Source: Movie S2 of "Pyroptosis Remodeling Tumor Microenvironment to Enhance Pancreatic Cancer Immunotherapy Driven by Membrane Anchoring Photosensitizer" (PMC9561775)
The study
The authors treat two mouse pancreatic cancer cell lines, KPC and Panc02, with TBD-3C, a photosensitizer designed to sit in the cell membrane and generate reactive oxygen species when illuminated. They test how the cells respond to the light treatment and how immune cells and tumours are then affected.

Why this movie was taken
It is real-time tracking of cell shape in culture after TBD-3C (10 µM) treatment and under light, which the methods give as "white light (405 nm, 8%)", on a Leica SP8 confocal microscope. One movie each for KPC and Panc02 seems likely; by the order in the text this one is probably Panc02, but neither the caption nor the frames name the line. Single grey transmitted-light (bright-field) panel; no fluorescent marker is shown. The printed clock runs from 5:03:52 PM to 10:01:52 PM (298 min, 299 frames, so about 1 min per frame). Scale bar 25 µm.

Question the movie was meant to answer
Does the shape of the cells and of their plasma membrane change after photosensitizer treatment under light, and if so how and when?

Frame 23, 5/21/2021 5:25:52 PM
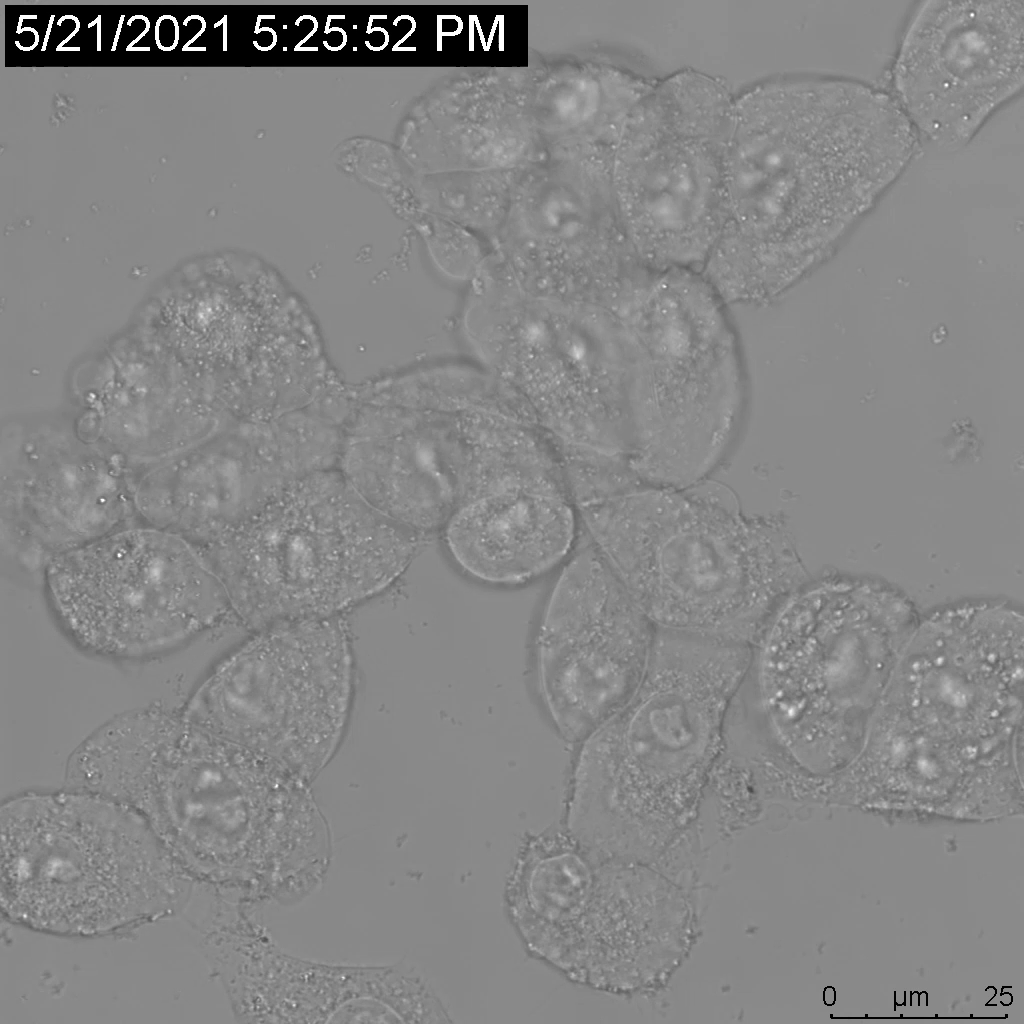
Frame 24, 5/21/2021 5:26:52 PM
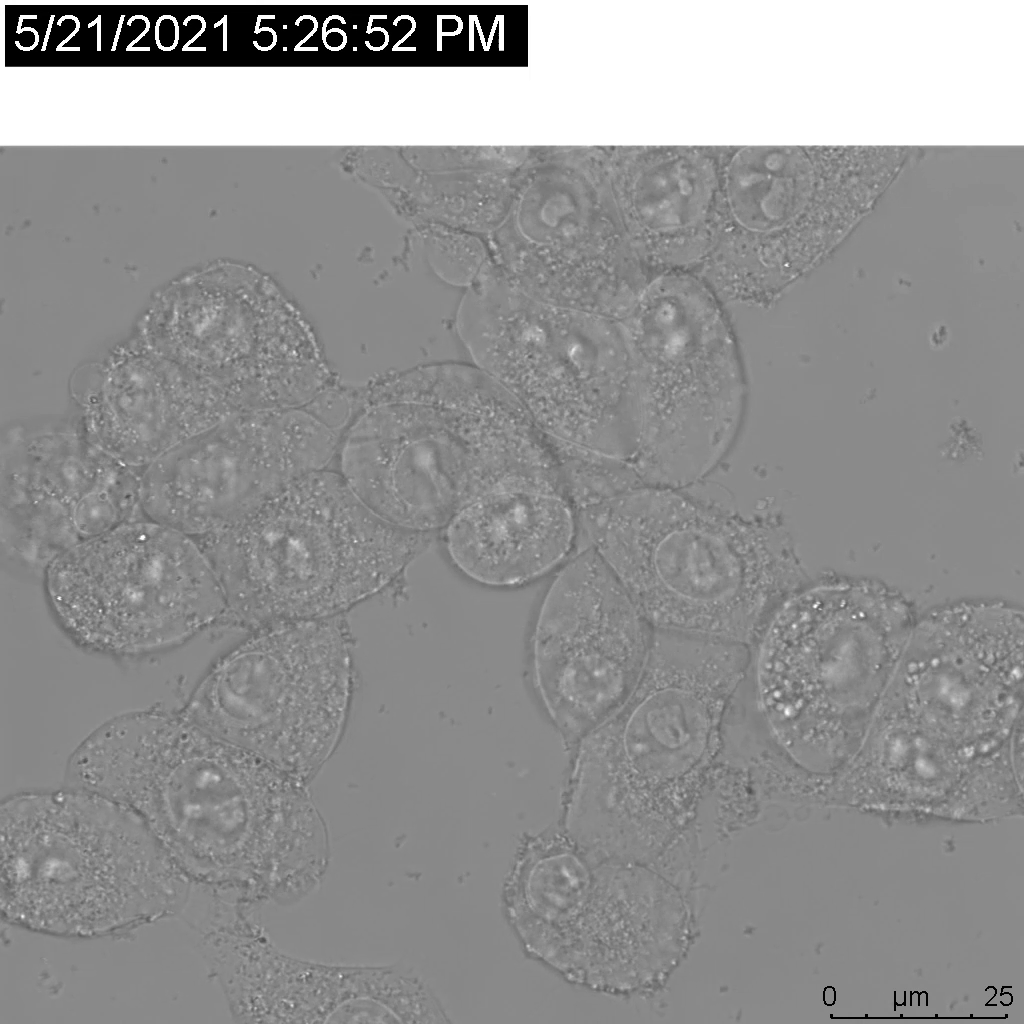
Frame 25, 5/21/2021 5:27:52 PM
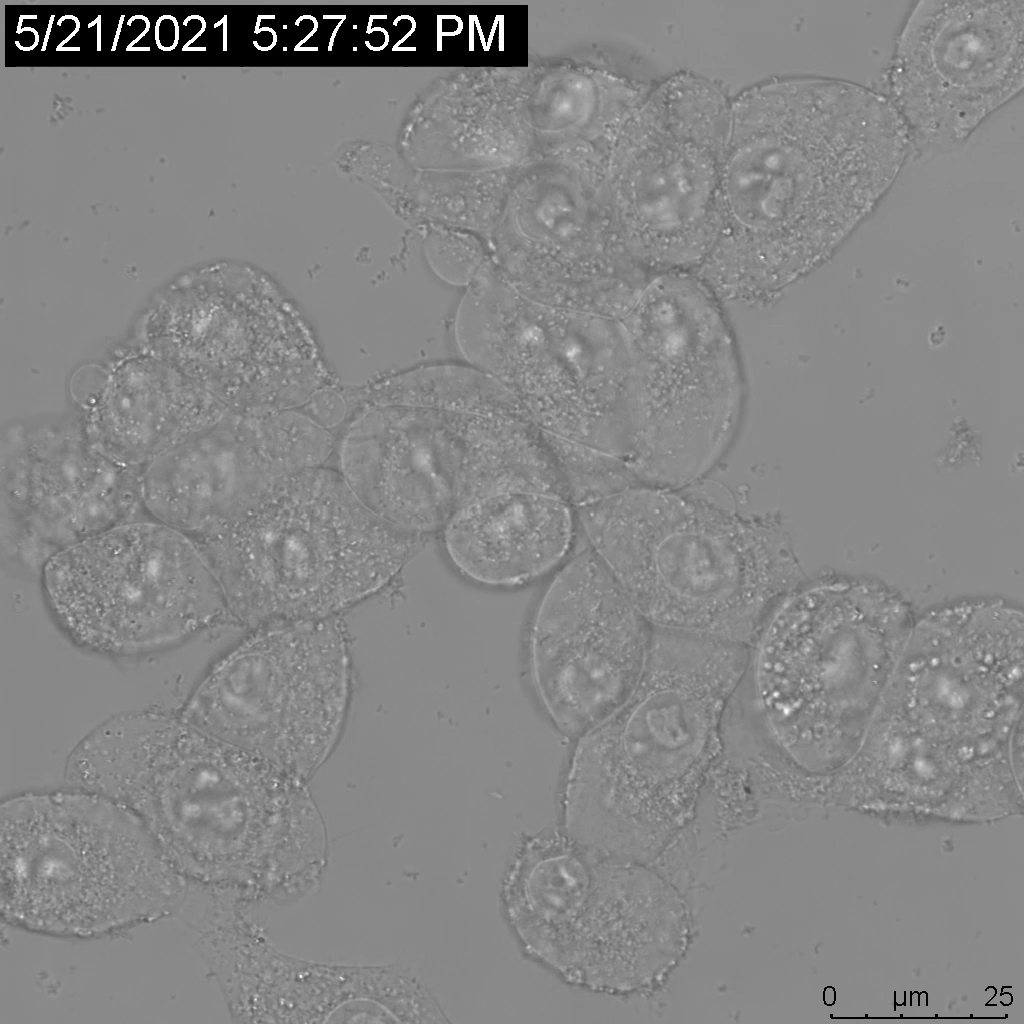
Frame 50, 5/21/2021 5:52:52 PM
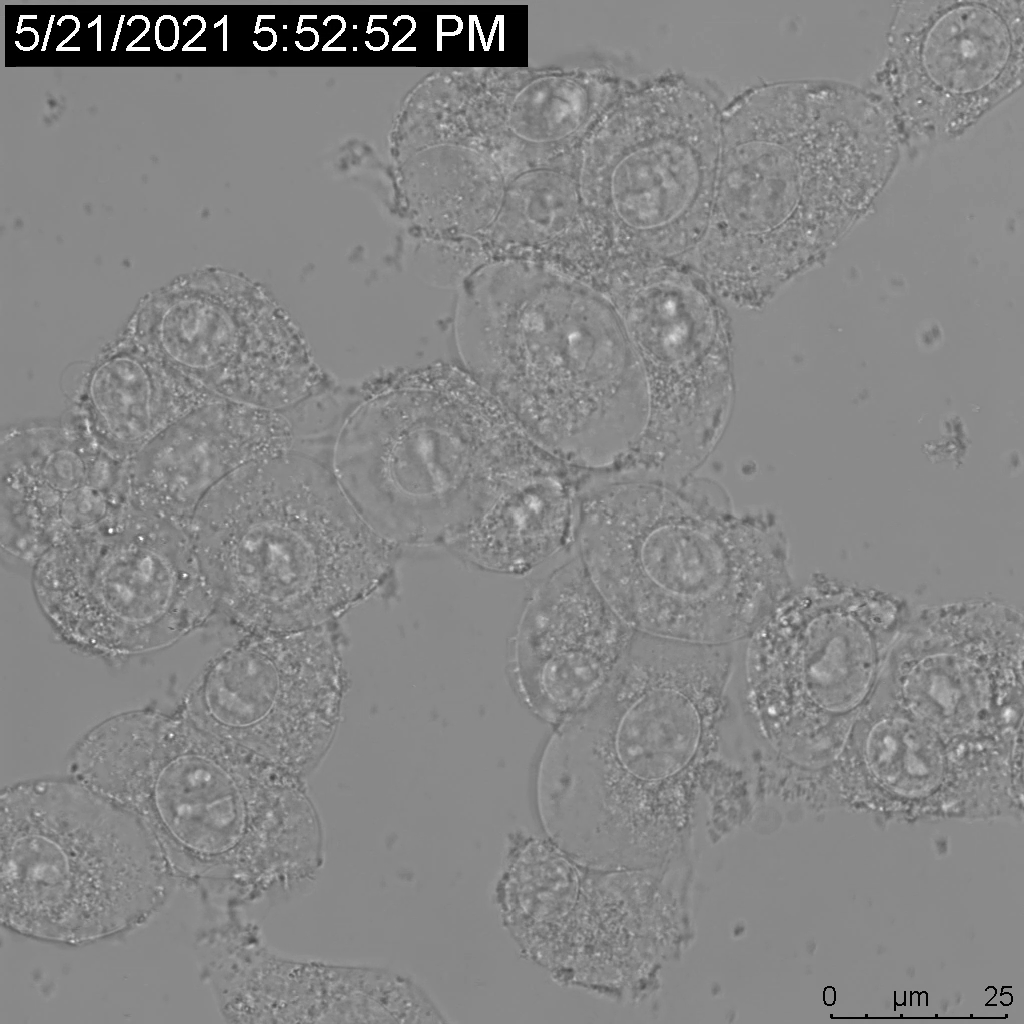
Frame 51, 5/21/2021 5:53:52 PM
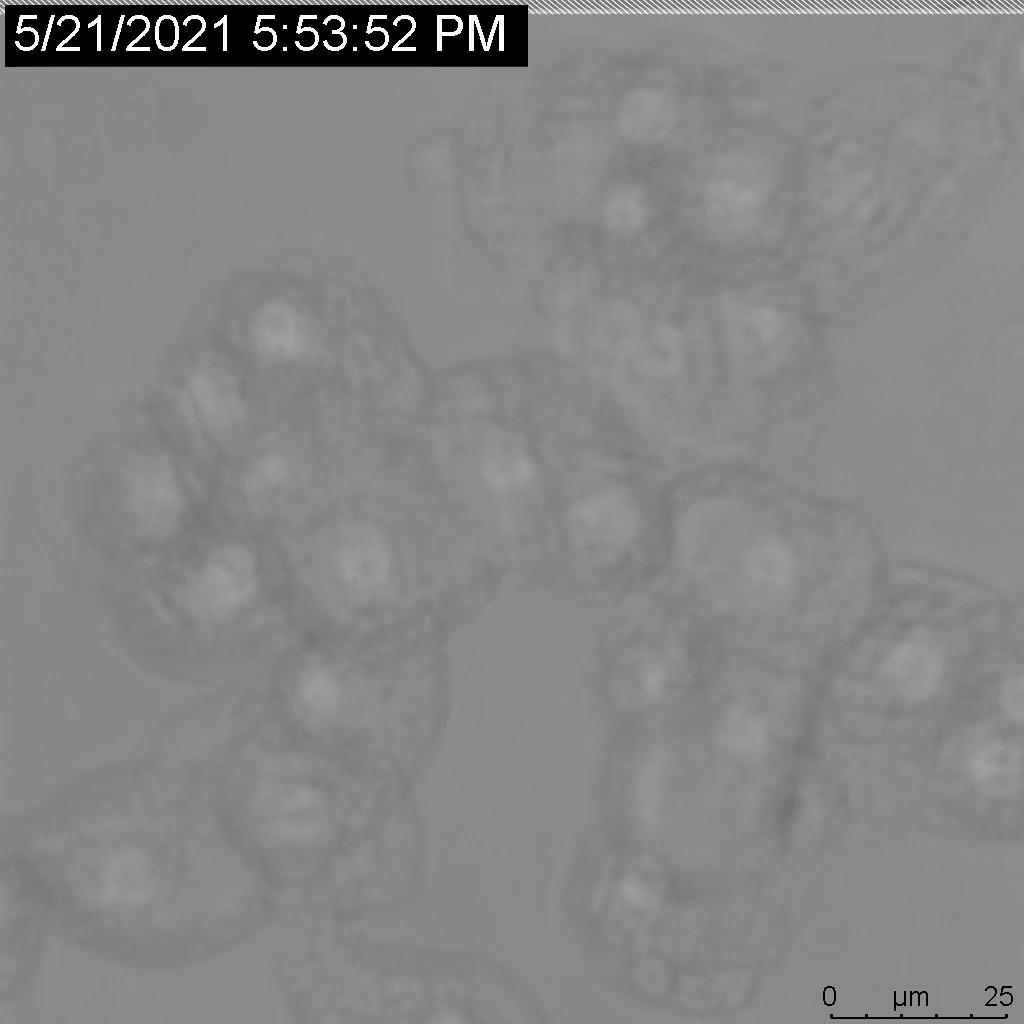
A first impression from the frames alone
Three separated cells lose volume within about the same minutes while neighbours keep swelling. Frames: the small central cell is a smooth, nearly round body to about frame 35. By frame 43 it is smaller and irregular. The notes place narrowing of two other cells in the same 5:42-5:46 window, while a clear body and a broad bulge form elsewhere. Notes favour squeezing by swollen neighbours, but compression does not by itself explain similar timing in different clusters. Established knowledge: swelling through small pores depends on trapped macromolecules, and a larger breach lets the cell deflate. Inference: a shared light dose may bring several cells to a second permeability step at similar times, so shrinkage here could mark lysis rather than recovery or compression. It may be the nearest thing to a rupture event in this movie.

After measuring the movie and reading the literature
Some swollen cells suddenly start to shrink
In one movie of light-treated cancer cells, 4 of 16 outlined cells changed within about a minute from swelling or steady size to shrinking, each at a different time, which looks like membrane failure but was not tested with a leakage dye.

What cannot be tested comes first. This is one bright-field plane without a leakage dye or unlit control, so neither volume nor membrane rupture is shown, and Movie S1 does not clearly repeat the event.

What is seen is narrower than the first reader's claim. Of 16 outlined cells, four change abruptly to area loss between frames 28 and 50. Two were among the reader's three; two were not listed. The times are frames 34, 36, 39 and 41-42, so they are close but not simultaneous, and most cells do not switch.

The small oval cell is clearest. It swells to frame 38, loses about 9 % of its outline area in one minute, then shrinks more slowly. Its lower edge, facing open medium, recedes more than the rest of the border, so squeezing alone is unlikely. Its dark edge halo falls sharply, then partly returns; a small focus step at frame 40 may exaggerate this. A bottom cell shows a similar step at frame 36.

The cell below the oval reverses at frame 34 and loses its halo, but its free edge only stops advancing. My earlier reading that it receded came from the dimming halo and is withdrawn. Its right neighbour gains area in the same frame, so compression remains possible. The left-middle cell was not swelling first. It jumps at frame 41 without losing area, then shrinks from frame 42, so a mechanical snap is a serious rival. The right cell of the upper pair shows only slow drift, which compression explains.

The idea that neighbours expand into the failed cell is weak: of four neighbours measured, one gains at once, one grows slowly, and two show no gain. The large clear cell beside the oval moves bodily instead. Local change maps rule out a focus jump as the whole cause, because most of the field is still at frames 34, 39 and 41. A clear-bodied cell at frame 60 loses halo without clear deflation, so halo loss is not proof of collapse.

The favoured inference is one-by-one failure of membranes in some swollen cells. The paper's LDH and propidium iodide data fit this, but only for populations. Its text passages and Figs 1, S2 and S3 report swelling and bubbles, not this later phase. Swelling followed by contraction after lysis is already measured in pyroptotic macrophages (PMC6294780). This is a modest new case of a known kind.

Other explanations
1. Compression by neighbours. Best for the right cell of the pair (about 75 %). Real contender for the f34 cell (about 30 %): right neighbour gains in the same frame, loss is only at shared borders. Against it there: the free edge should be pushed out but stalls, and halo drops. Poor for the oval (about 10 %): free edge recedes most, the clear neighbour does not gain.

2. Mechanical snap or adhesion release. Explains bodily shifts at f39 and f41 and the left-middle jump without area loss; does not by itself explain later tails. About 20 % for the oval, 35 % for the left-middle cell.

3. Focus or stage step. Not the whole explanation: changes are confined to different cells in different frames. The f40 step exaggerates the second part of the oval halo loss. About 5 %.

4. Regulatory volume decrease or repair. Expected to be gradual; not tested. About 5 %.

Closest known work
Nearest: PMC6294780 (opened): pyroptotic macrophages swell up to 50 % from about 13 min before rupture, then contract after lysis, timed by Sytox Green. Same: swell, sudden switch, contract, per cell. Left as new: only the setting (photosensitized tumour cells in contact) and one neighbour that gains as its partner shrinks.

PMC5752838 (opened): review; pyroptotic cells flatten with little swelling. Same: shape change with lysis known; differs: swelling is marked here.

PMC10657445 (opened): swelling induces NINJ1 oligomerization in regulated necrosis. Same: swelling upstream of permeabilization; no deflation kinetics in passages read.

PMC9754625, PMC10611922: not opened, abstracts only. Searches for photodynamic deflation or neighbours expanding into a lysed cell gave no direct match.

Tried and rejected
- Synchronous step from a shared dose: staggered, 4 of 16.
- Neighbours generally pushing in: 1 of 4 clear coincident gain.
- Free-edge recession in the f34 cell: claimed from a check, withdrawn after threshold-free border motion.
- Whole-field focus change: local maps.
- Debris drift check: two of three patches unusable.
- First flow run gave no output.
- Upper-right polygon as control: flow fails.
- Movie S1 f22: bulge fusion.
- Not run, not possible here: dye leakage, volume, untreated control, isolated cells.

